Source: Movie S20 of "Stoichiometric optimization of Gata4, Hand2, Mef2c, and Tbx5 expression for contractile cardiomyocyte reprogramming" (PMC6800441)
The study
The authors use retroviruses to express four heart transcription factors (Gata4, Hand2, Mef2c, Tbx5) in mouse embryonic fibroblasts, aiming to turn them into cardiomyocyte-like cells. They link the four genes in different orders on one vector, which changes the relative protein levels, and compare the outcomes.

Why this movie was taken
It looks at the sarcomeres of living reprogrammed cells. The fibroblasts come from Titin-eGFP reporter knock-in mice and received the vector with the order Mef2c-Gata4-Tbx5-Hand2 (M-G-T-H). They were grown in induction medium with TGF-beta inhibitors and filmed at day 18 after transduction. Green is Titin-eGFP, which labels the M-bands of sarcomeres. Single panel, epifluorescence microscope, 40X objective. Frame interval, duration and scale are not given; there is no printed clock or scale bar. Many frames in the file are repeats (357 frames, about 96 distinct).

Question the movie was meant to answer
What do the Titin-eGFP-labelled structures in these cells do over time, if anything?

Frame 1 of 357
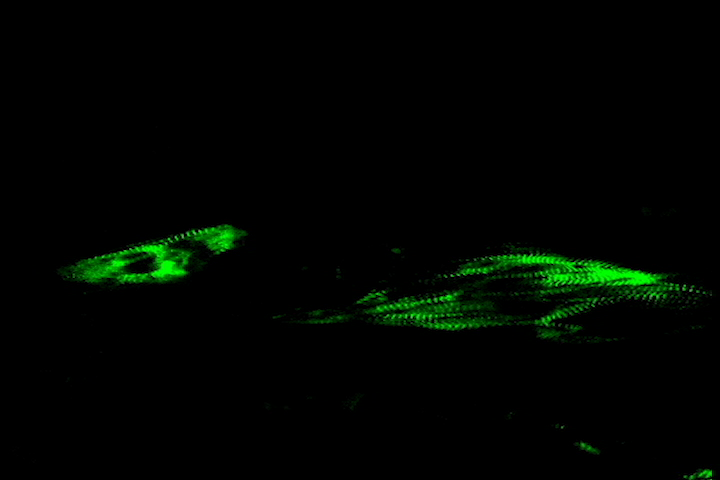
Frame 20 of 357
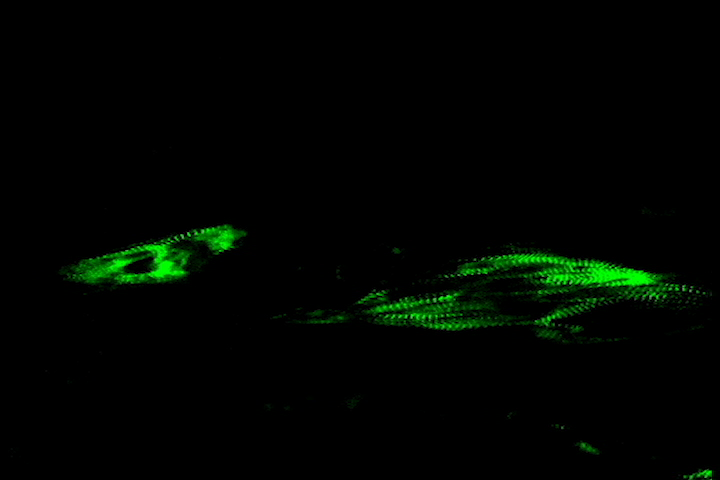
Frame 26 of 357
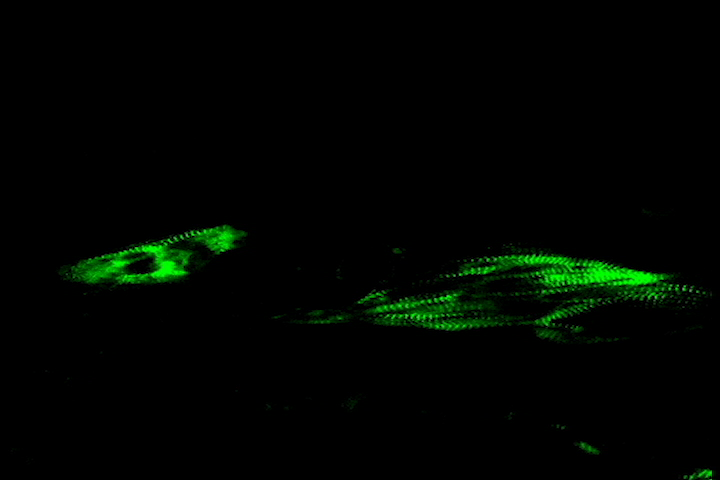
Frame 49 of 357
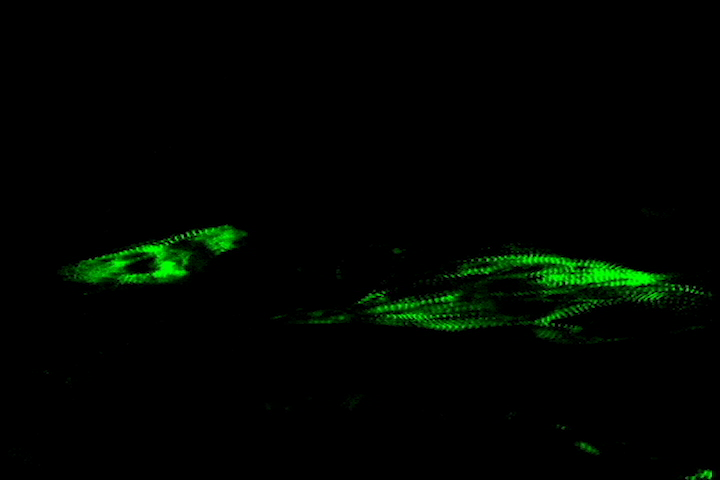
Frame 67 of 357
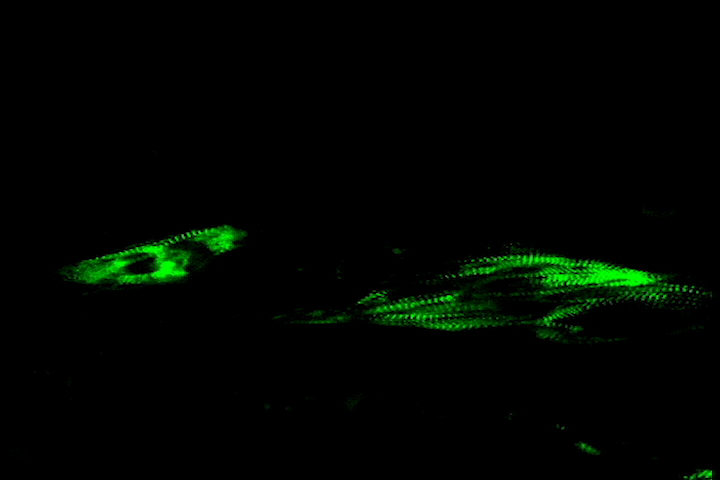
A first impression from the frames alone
Leaning and chevron-shaped M-bands may act as a built-in motion record, with the chevron tip marking a turning point of the beat. Frames: M-bands in the same bundle stand upright in some pictures, lean one way or the other in others, and form zigzags within the dense bundle (for example 11, 121-123). Shifts form bands that cut across myofibrils and diffuse titin alike. Established: if rows are recorded one after another, a moving vertical stripe is drawn as a slanted one, with the slant giving velocity and a reversal of slant giving a change from shortening to re-extension. Inference: each picture may hold a short stretch of the beat, so shortening speed relative to row time, and perhaps the minimum number of reversals per picture, could be recovered even though the file has no time base. Some lean may instead be real sliding of one myofibril past another.

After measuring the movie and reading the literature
Slanted sarcomeres likely come from row-by-row recording
The stripes of these beating reprogrammed cells lean differently from picture to picture, most likely because each picture was built up row by row while the cell twitched, but the lean cannot be turned into a trustworthy speed from this file.

The deciding test, line time from the raw file or a simultaneous-exposure film of the same cells, cannot be run here; the cause below is inferred from geometry.

The first reader saw M-bands that lean and zigzag and proposed that each picture records the beat row by row. The lean is real. The file holds 30 source pictures played twice, with twelve one-frame transitions; the two inspected are interlaced mixes. Within held pictures, lean varies with an SD of 0.20-0.33 px per row in four regions of S20, against 0.012 px export noise. It exceeds 0.15 px per row in 11 to 19 of 30 pictures, depending on region. Frames 121-123 are one picture.

Row-by-row recording is well supported. In 4 of 4 Titin-eGFP movies, departures from the resting picture form bands 5-9 rows thick along image rows. At 40 px, mismatch correlates 0.21-0.32 along the row and -0.08 to 0.01 otherwise, and the bias survives windows stretched the other way. The oblique cell of S22 carries horizontal bands. Separated windows are disturbed on the same rows in S19 (r 0.64) and in 3 of 3 window pairs of S20's larger territory (0.14-0.30), but S21 is at its null limit (0.10) and S22 is null (-0.03). The one pair of separate S20 cells is uncorrelated (-0.05), which argues against vibration. Bands do not stay on fixed rows. S7 shows no row preference, but is a weak control.

I infer slow scanning, probably seconds per picture. This sits badly with 'real-time' in the text and an epifluorescence microscope in the legend. The movie supports twitching but not the time course of a beat.

The rest of the claim is not supported. Signed lean agrees at best marginally between neighbouring windows (0.16, 0.12) and not in the tail (-0.04); row steps wrap around the M-band period; 2-3 of 30 pictures per bundle pass a coarse reversal test. Band flanks are symmetric in 4 of 4 movies, and no band order can be followed between pictures. Band spacing is convincing in 1 of 4, S21, at about 106 rows. A chevron tip as a turning point is plausible but unproven, and sliding between myofibrils may add to the lean.

The paper does not report this in the passages, figure and supplement text examined. The principle and row-wise recovery are published. This is a known recording artefact, useful as a caution on Movies S19-22.

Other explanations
Real sideways sliding between myofibrils as the main cause: about 6%. Against: horizontal bands in an oblique cell (S22), no persistence at fixed rows. For a contribution: M-bands in Fig. 3A insets of immunostained cells are not all upright, and the median picture keeps lean (-0.33 px/row in the upper bundle), although that median averages warped pictures. The share of sliding in the lean was not separated.

Interlace combing from video export as the cause: about 1%. Real, but confined to 12 one-frame transitions; it cannot explain lean inside held pictures.

Stage vibration or scanner line jitter: about 2%. It should shift both S20 cells together on shared rows; row shifts are unrelated (r -0.08, null limit 0.11; unsigned r -0.05, null -0.19 to 0.18). Tested on one pair of cells; the same null would arise if the two cells beat at different times.

Whole-picture exposure with a travelling contraction wave: about 1%; a wave would be expected to follow the cell axis rather than image rows.

Rolling-shutter camera: included in the 90% (about 12%). Same geometry, but needs a much longer row time than usual camera readout (established knowledge).

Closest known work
Nearest, opened: PMC4428079 (passages), a review of cardiac laser-scanning microscopy. Same: point scanning plus heartbeat distorts single frames, and correlation finds motion-free segments. Differs: in vivo, aimed at removal.
PMC13289718 (passages opened): in point scanners, line scanners and rolling shutters, motion is a function of row index and can be estimated. Same principle; not sarcomeres.
PMC6201912 (passages opened): strip registration recovers eye motion within raster frames; motion parallel to the fast axis gives shear. Essentially the proposed row-by-row fit, in the retina.
Listing only, not opened: PMC9022085 and PMC6610068 (red-cell velocity from laser line scans), PMC6485312 SarcTrack, PMC9031802.
What is left as new: only that these four Titin-eGFP movies show the known distortion. I found no paper reading M-band slant as a beat record, but the search covers titles and abstracts only.

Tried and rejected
Signed row shifts between S20 blocks: r 0.14 (left-middle, null limit 0.15), -0.08 (left-right), -0.04 (middle-right), none above null. Unsigned mismatch within the larger territory does correlate (0.14-0.30).
Same rows across the field: S21 r 0.10 at its null limit, S22 -0.03.
Beat period from band spacing: S21 106 rows (z 4.7); S22 135 rows (z 3.2) and S20 178 rows (z 3.9) are weak because many lags were tested and z was not corrected for that; S19 none (z 2.2).
Following bands across pictures: no lag exceeds the null in 4 of 4 movies.
Shortening/relaxation asymmetry: interval includes zero in 4 of 4 movies.
Lean agreement in the tail: r -0.04; dense bundle, second pair: 0.11, inside the null.
Block matching is limited by the repeating pattern.
S7 control: equal along-row and down-column correlation, but mismatch SD 0.06 against 0.34-0.42 in the Titin movies, so the metric barely detects its motion.

